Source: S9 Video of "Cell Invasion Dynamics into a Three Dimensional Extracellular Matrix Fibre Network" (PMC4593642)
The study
The authors build a computational model of how a cell and its filopodia (thin protrusions) move into a 3D network of matrix fibres, and compare it with live imaging of human umbilical vein endothelial cells (HUVECs) in collagen I gels inside a microfluidic device.

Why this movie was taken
It is one of three experimental recordings, in gels polymerised at pH 9, 7 or 5, which changes pore size, fibre diameter and stiffness. This is the pH 7 gel (2.5 mg/ml collagen), matched to the model with 1.0 µm pores. Medium contained VEGF and S1P. Green is cytosolic GFP in the HUVECs; white/grey is collagen fibres, seen by confocal reflectance. It is a 3D confocal view, 60x, one frame every 5 min, described as covering 60 min. Scale bar 30 µm, bottom left, with the clock beneath. The small box at top right is an overview; the colour bar is labelled Time. The last frame again reads time zero and looks like the first, so the clip probably loops back.

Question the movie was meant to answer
How do the cell, its protrusions and the surrounding collagen fibres behave over time in this gel?

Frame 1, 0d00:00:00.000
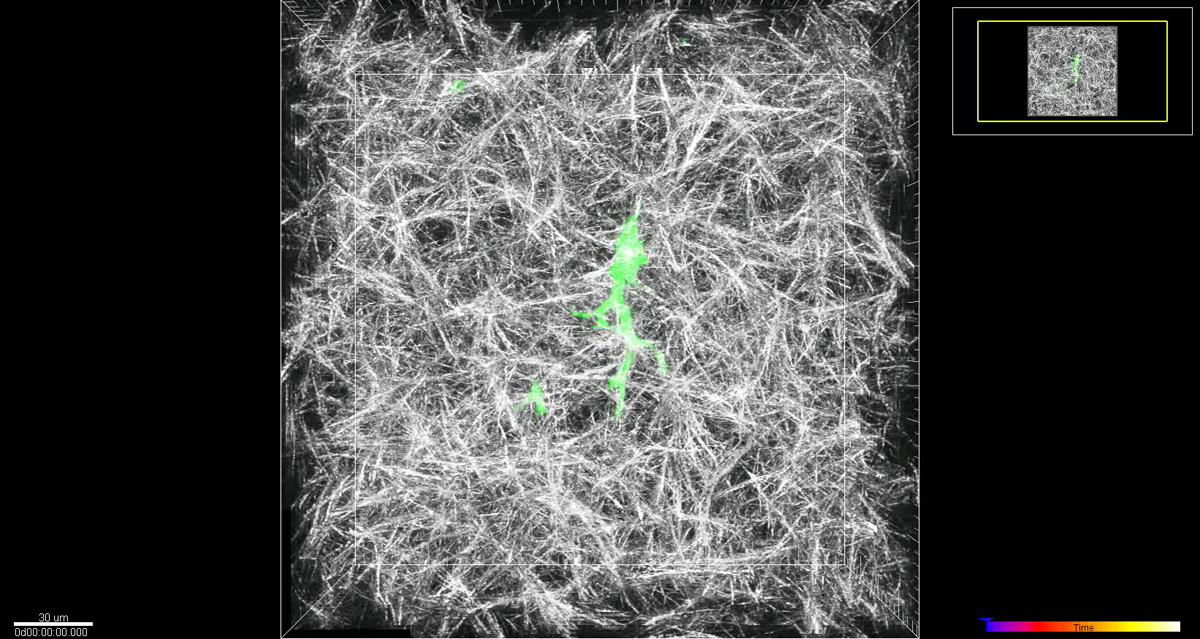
A HUVEC, a human endothelial cell, is embedded in collagen I and already spread as a polarised, branched cell, in the form of a sprouting tip cell. Its thick body, probably holding the nucleus, sits at one end. A long process runs from it and splits into several arms, making the cell roughly 80 µm long. These arms are several micrometres wide, so they are actin-supported protrusions larger than single filopodia, which may hold too little cytosolic GFP to show.

In endothelial cells generally, VEGF promotes protrusion and S1P tunes Rho-family GTPases and contractility. Filopodia bind collagen through integrins, and actomyosin then pulls on the fibres. The cell advances if adhesions hold and pores let it through, or are widened by deformation or MMP proteolysis. Gel pH sets pore size and stiffness, so the movie tests how this intermediate mesh shapes that cycle.

The fibres run in many directions around dark pores. A few bright strands converge on the branched region, perhaps through earlier traction or by chance; one frame cannot tell. A small GFP-positive piece beside the lower arms is either another cell or a part whose connection is hidden. Which end leads is still unknown.

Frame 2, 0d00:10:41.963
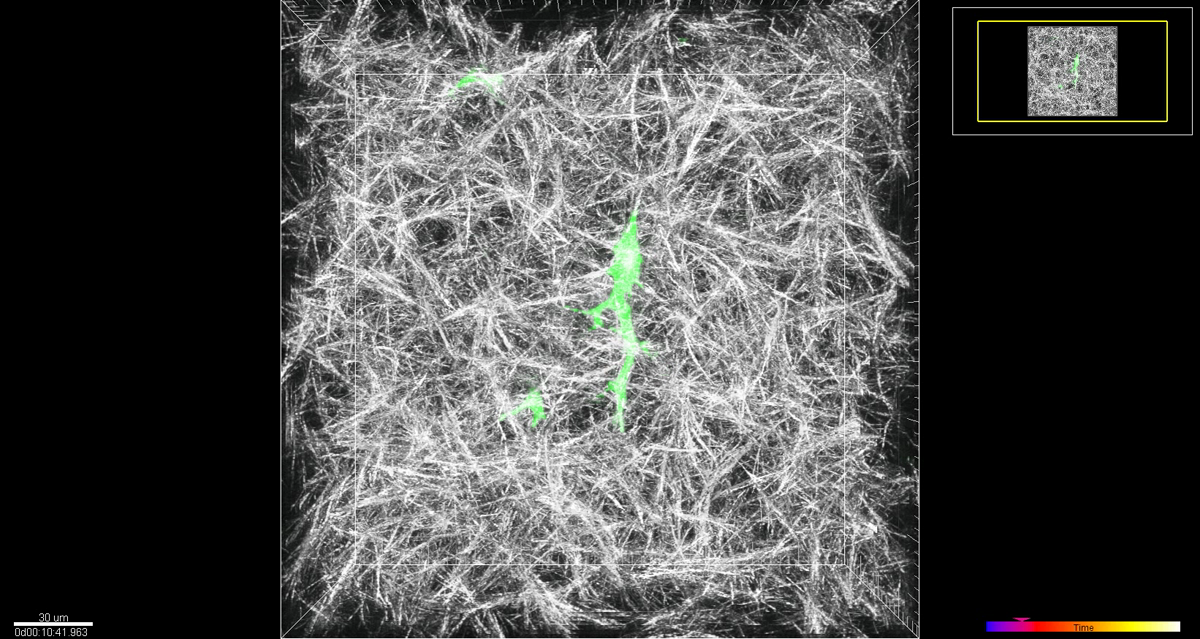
The HUVEC is reshaping its branched end while its rear tip stays anchored, probing the gel rather than moving through it. The curved side arm, about 15 µm long before, has pulled back to a short, spiky stub near the branch point. Meanwhile the lowest arm has lengthened by roughly 5 µm, or about 0.5 µm/min, and put out a fine side branch. The arm on the opposite side now ends in a thinner, more pointed tip.

Probably, actin polymerisation drives the growing tips, while the lost arm had weaker adhesions and was drawn in by actomyosin. The widest part of the body lies about 3 µm nearer the branched end, a hint that this end is the front.

The collagen responds locally: the strands between the branch region and the neighbouring GFP-positive piece shift together by about 0.6 µm, along the shaft toward the lowest arm's tip and slightly away from it, while fibres far from the cell barely move. They were drawn up toward the branch before, so losing the arm on the other side probably released that pull. The neighbouring piece, which is extending its own process, could instead be pulling them its way. GFP near the gel's upper edge also enlarges, so the surrounding cells are alive and protrusive.

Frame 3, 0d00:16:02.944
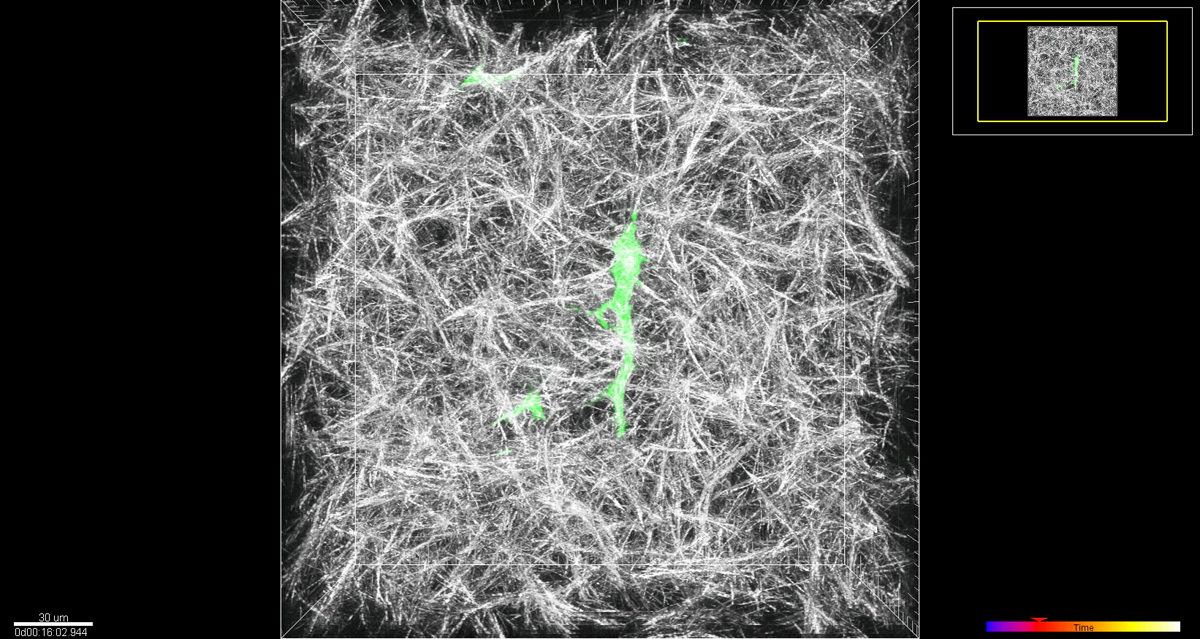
The HUVEC is now concentrating its protrusive effort in a few arms while its body stays put. The stub left by the retracted side arm is almost gone, completing that withdrawal and leaving a smoother shaft. The lowest arm gains perhaps another 2 µm, continuing its earlier slow growth, and its fine side branch also lengthens. Probably, actin assembly and integrin adhesion sustain these tips, while the cytoplasm of the failed arm is drawn back into the shaft.

The opposite arm keeps its pointed tip, but its inner spur now curves toward the shaft, enclosing a gap of about 5 µm. The cell may be reaching around fibres through neighbouring pores, although overlap in depth could give the same ring.

The body's tapered far end has a narrower neck, perhaps early thinning of a trailing tail, but its tip has not moved, so the rear has not released. The neighbouring GFP-positive piece extends its process slightly. The main collagen bundles hold their layout, so any traction has not visibly rearranged the mesh.

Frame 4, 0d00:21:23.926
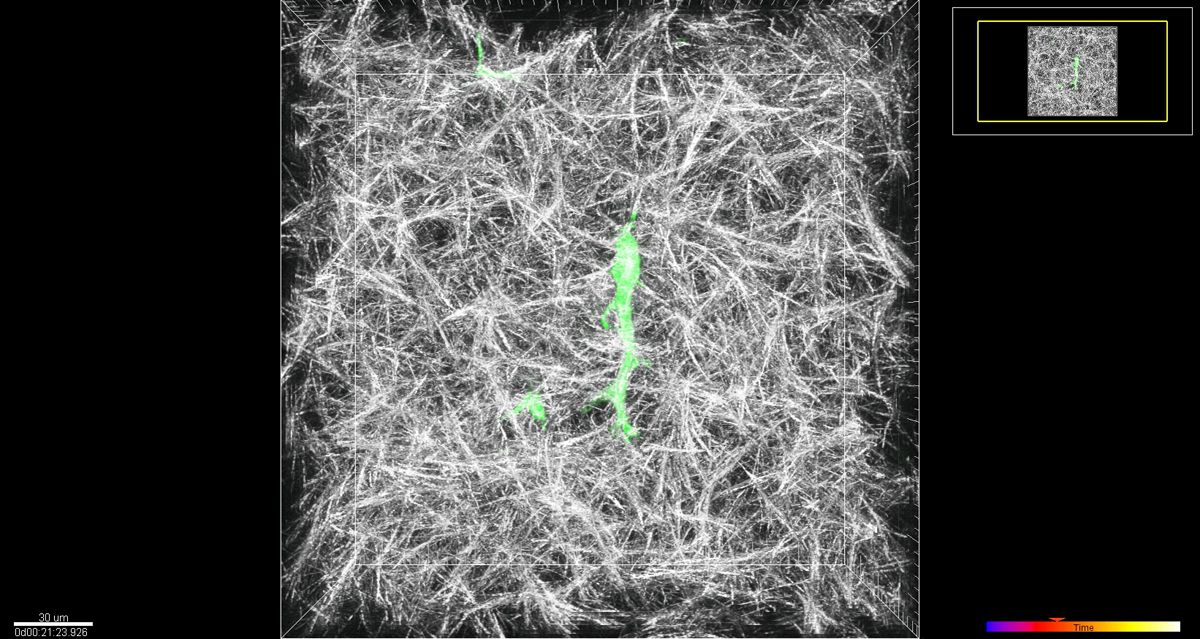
The HUVEC is swapping protrusions along its shaft, giving up one arm while starting another, with its rear still anchored. The arm nearest the body has lost its pointed outer tip, roughly 10 µm in about 5 min, leaving only the curved spur. The spur's tip now lies free of the shaft, so the earlier loop was probably a close approach or overlap in depth rather than a stable ring around fibres.

Farther along the opposite side, the shaft has put out a new protrusion about 6 µm long. The lowest arm has gained little length, but its tip has splayed into short fingers. Probably, branched actin is broadening this tip to sample several pores, while actomyosin withdraws arms whose adhesions failed.

The body has become smoother and more oval, perhaps through cortical tension, without clear translocation. The GFP-positive cell near the gel's upper edge has thinned and sent out a process of about 15 µm. The collagen bundles largely keep their layout, so lasting matrix remodelling is still not evident.

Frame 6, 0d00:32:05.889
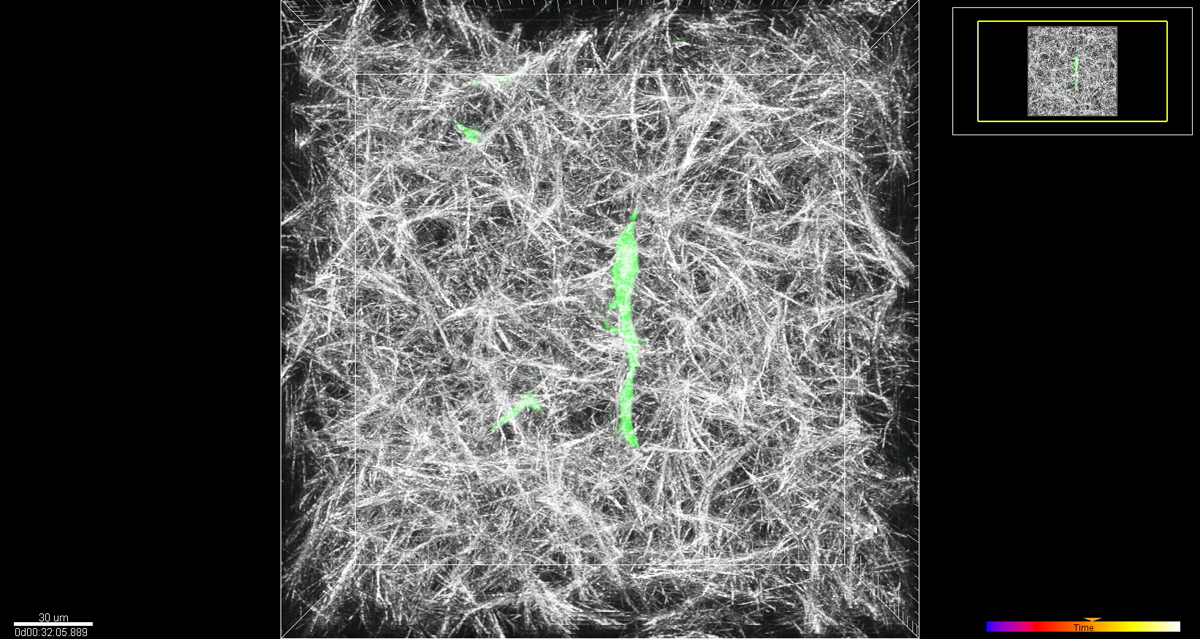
The HUVEC is consolidating its branched front into one leading process, giving up side protrusions while its body and rear stay anchored. Over almost 11 min the lowest arm has lost its side branch, about 13 µm long, and its splayed fingers. The new protrusion across the shaft has also vanished, so it was short-lived. The remaining tip is smooth and has advanced only about 2 µm, or 0.2 µm/min, slower than its earlier growth. Probably, adhesions hold along this one path, while actomyosin retracts the losing arms and their cytoplasm returns to the shaft.

The spur near the body again curves to meet the shaft, so my earlier reading of a chance overlap is less certain; it may be repeatedly bending around fibres.

The neighbouring GFP-positive cell drops one lobe and extends the opposite process. GFP now appears about 25 µm inside the gel's upper edge, either that cell relocating or another part entering view.

The main collagen bundles and the dark pore beside the withdrawn branch remain, but fibres edging that pore shift by about 0.3–0.5 µm, several times the movement far from the cell. The branch letting go or the reshaping neighbour could each cause this.

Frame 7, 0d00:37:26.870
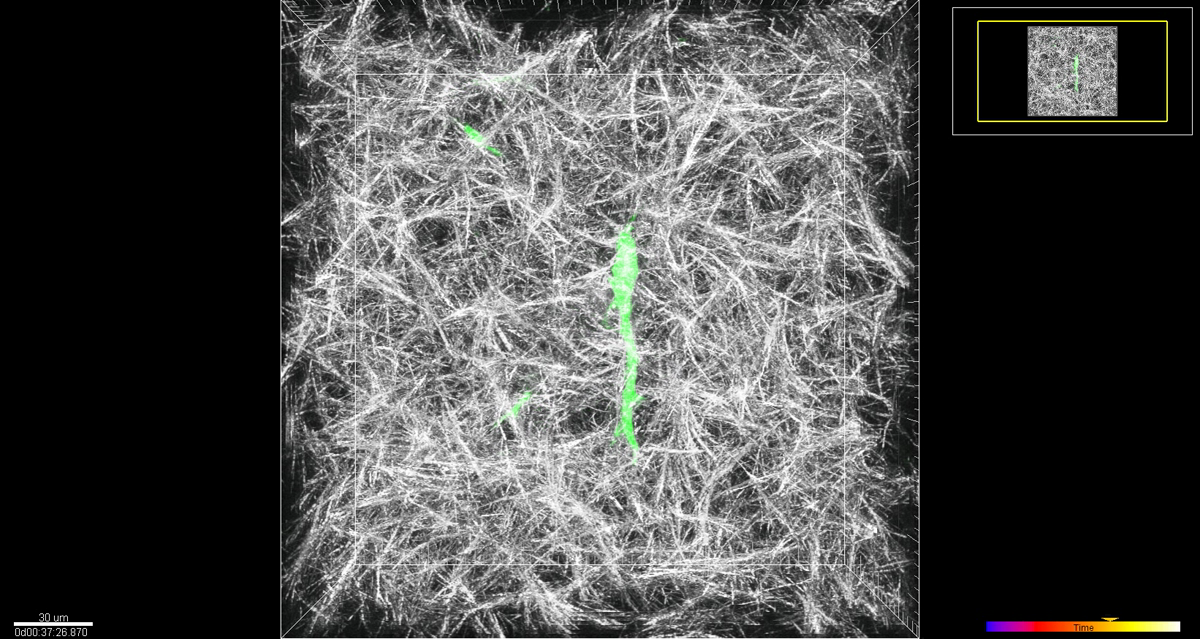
The HUVEC is protruding again from its branched end, while its rear tail begins to give way. From the previously smooth tip it has pushed a thin extension about 6 µm ahead, faster than its earlier growth. It has also grown a new side prong beside the tip and a short bump on the opposite side. My reading of consolidation into one path therefore described a pause, and the cell is still testing several pores. Probably, renewed actin assembly drives these thin probes before they adhere.

The spur near the body has faded to a thin trace, probably withdrawing its cytoplasm. At the rear, the tail has thinned and its tip lies about 3 µm closer to the body, an early hint of release, although the body has not clearly advanced.

The neighbouring GFP-positive cell has lost its hooked end, leaving a slender rod. The upper cell extends about 10 µm further inward as GFP behind it fades, favouring relocation. The main collagen bundles remain in place.

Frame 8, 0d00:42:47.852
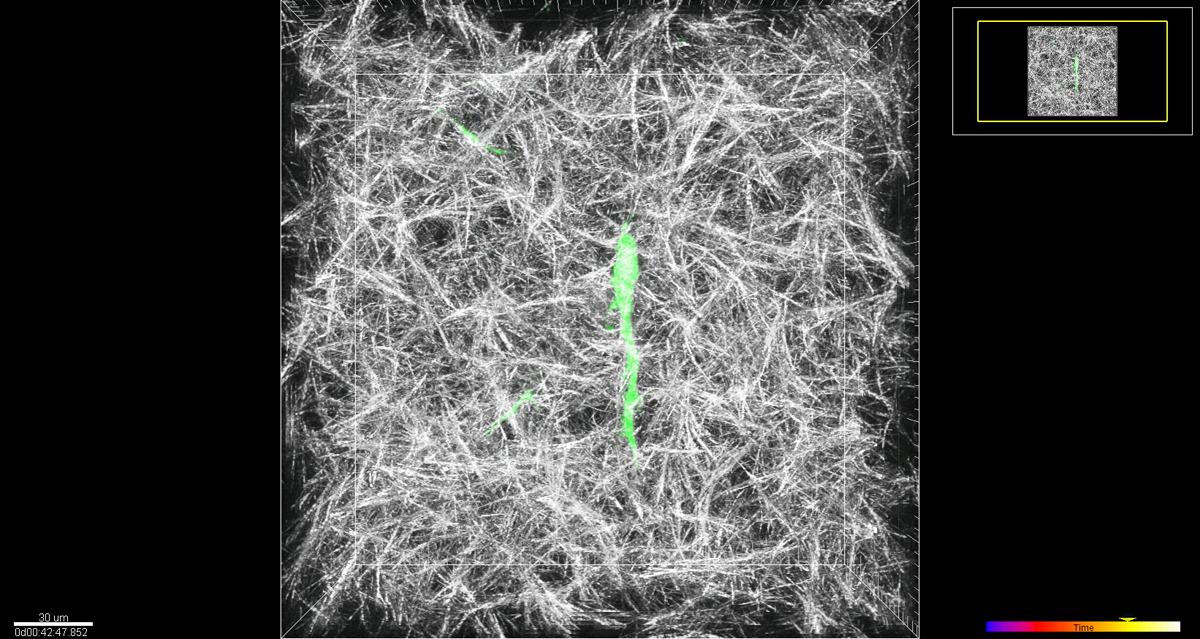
The HUVEC has not turned its latest burst of protrusion into forward movement. The prong beside its leading tip is gone and the short bump opposite has shrunk to a faint trace, while the fine tip extension holds its reach but looks weaker. These probes probably failed to build lasting adhesions, so their cytoplasm drained back into the shaft.

The spur near the body still curves toward the shaft around a gap of about 5 µm, with a brighter bend, so its earlier fading was not a full withdrawal. The rear tail keeps nearly the same reach, within about 1 µm, but its outermost stretch has dimmed further. Cytoplasm is probably leaving it, although detachment is unproven.

The neighbouring GFP-positive cell's rod lengthens by about 5 µm at its outer end and forks at its inner end. The upper cell's thick segment has become a thin strand extended several micrometres both ways, which weakens my relocation reading and fits a process stretching as cytoplasm leaves it. The main collagen bundles hold their layout, and fibres beside the cell shift by only about 0.1–0.3 µm, so no strong new pull on the mesh shows.

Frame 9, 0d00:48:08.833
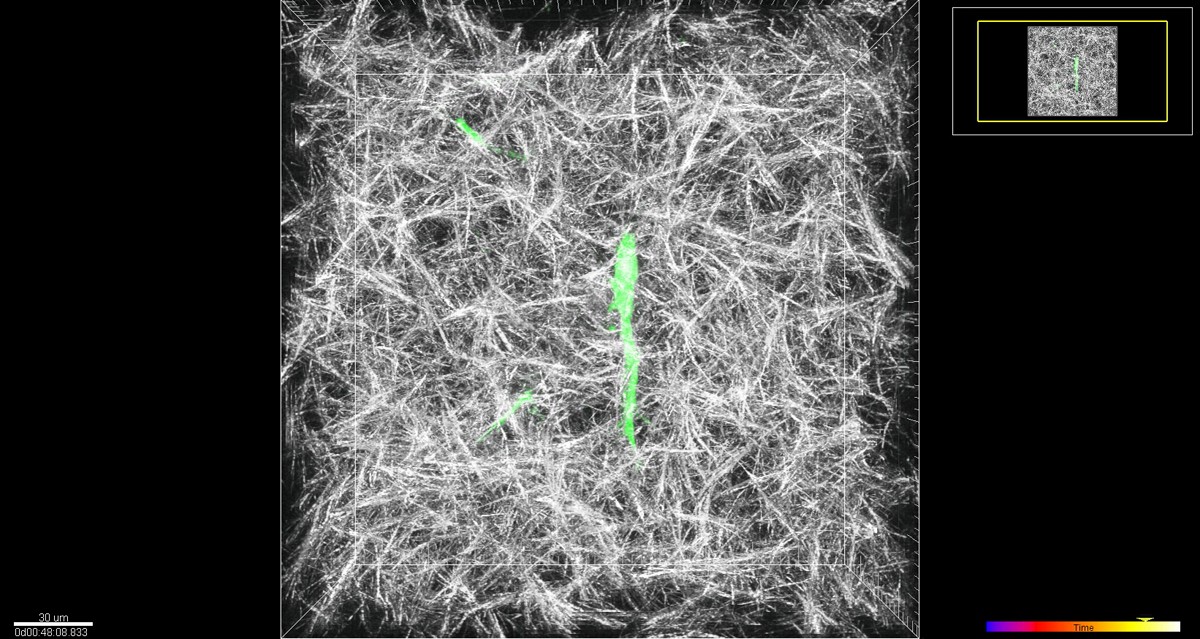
The HUVEC has now withdrawn its rear tail. The tapered end that had thinned earlier is gone, leaving a blunt body end about 5 µm closer to the front. Probably, rear adhesions let go and actomyosin drew the tail in. The thickest part of the body stays put, so this is rear retraction without translocation.

The front is not advancing to match. Its fine extension has faded to a trace, while thin spikes appear on both sides just behind the tip, one about 6 µm long, as probing shifts to neighbouring pores. The bulge behind them has smoothed. The spur near the body is reduced to a stub plus a separate spot at its former bend, probably joined by a thread too thin for GFP to show.

The neighbouring rod gains about 4 µm outward. The upper cell's GFP gathers at its outer end as the inner strand dims, suggesting that cytoplasm shifts back and forth rather than steady relocation. The main collagen bundles stay in place.

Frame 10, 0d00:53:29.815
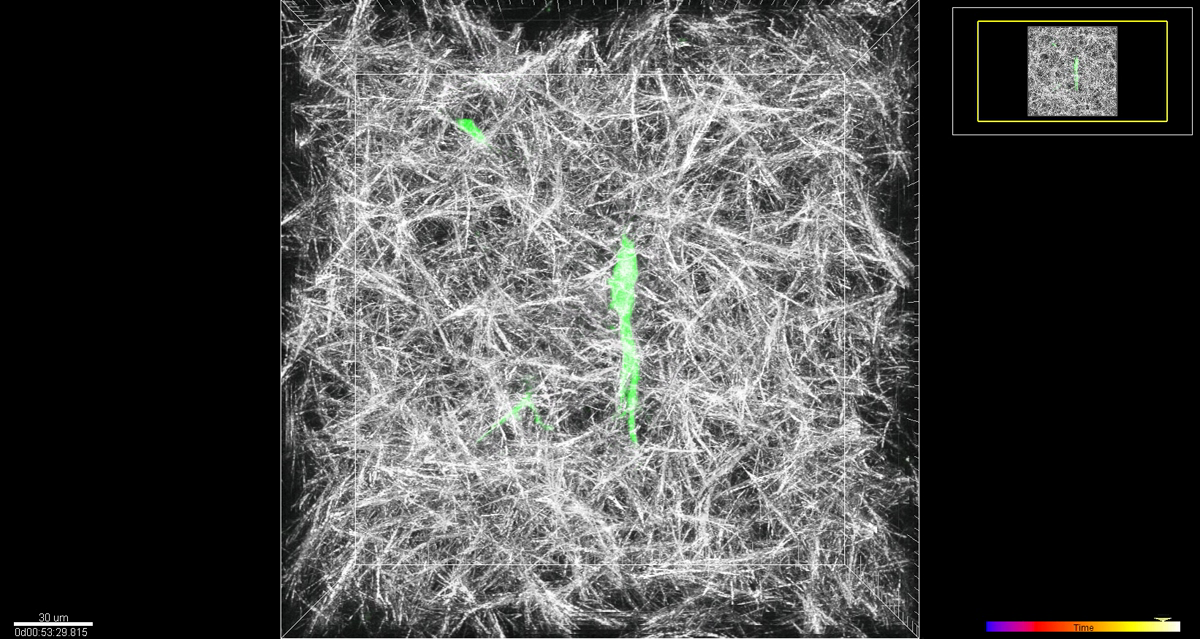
The HUVEC is now redistributing its cytoplasm without extending its reach. Its rear end narrows from blunt to tapered, the rear shoulder drawing in by about 3 µm, while the part of the body toward the branched end thickens and the spur's stub merges into its outline. The rear tip and the widest point of the body stay where they were. Actomyosin squeezing the detached rear could drive this, but cytosolic GFP cannot show whether the nucleus moves too.

The leading tip thins and falls back by about 2 µm, and the 6 µm spike on one side has gone. On the other side, part of the shaft separates into a faint parallel arm roughly 15 µm long. The shaft is probably dividing around fibres, or losing volume so that a gap already there shows.

The neighbouring GFP-positive cell regains a second arm of about 13 µm, making a Y with its rod; the faint trace there before suggests refilling of an existing thread. The upper cell's inner strand has nearly vanished as its outer part thickens, supporting cytoplasmic withdrawal.

The main collagen bundles remain in place, but fibres on both sides of the body and shaft move about 0.2 µm away from the cell. The cell is probably relaxing an inward pull, although a thickening body could push nearby fibres the same way.

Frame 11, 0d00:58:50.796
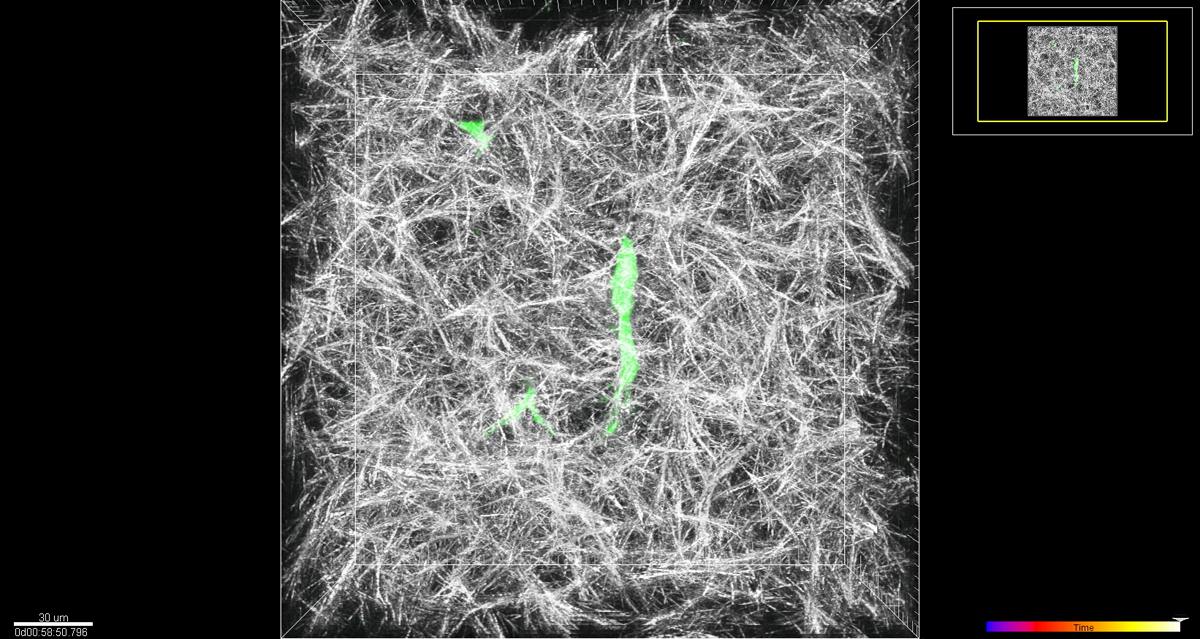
The HUVEC has switched its leading arm. The arm that led through most of the hour has withdrawn by roughly 15 µm in about 5 min, leaving faint traces, while the parallel arm has extended about 8 µm and now carries a GFP-rich tip beside the dark pore. That arm's persistence favours a true branch over a gap exposed by thinning. Probably, the old arm's adhesions failed and actomyosin pulled it in, while the shaft behind the fork swelled with returning cytoplasm, some of which may have fed the new tip. The area the cell covers also falls, so part of the old arm may remain as threads too thin to see. One arm swinging sideways between frames could look similar.

The rear tip and the widest part of the body hold their positions. The neighbouring cell's Y thickens at its junction and gains little reach, and the upper cell broadens into a triangle.

The main collagen bundles remain in place, but fibres behind the rear shift about 0.2 µm away from the cell, probably relaxing after the tail's release. Over the hour the cell replaced its arms and withdrew its tail, while its widest part moved about 6 µm toward the branched end.

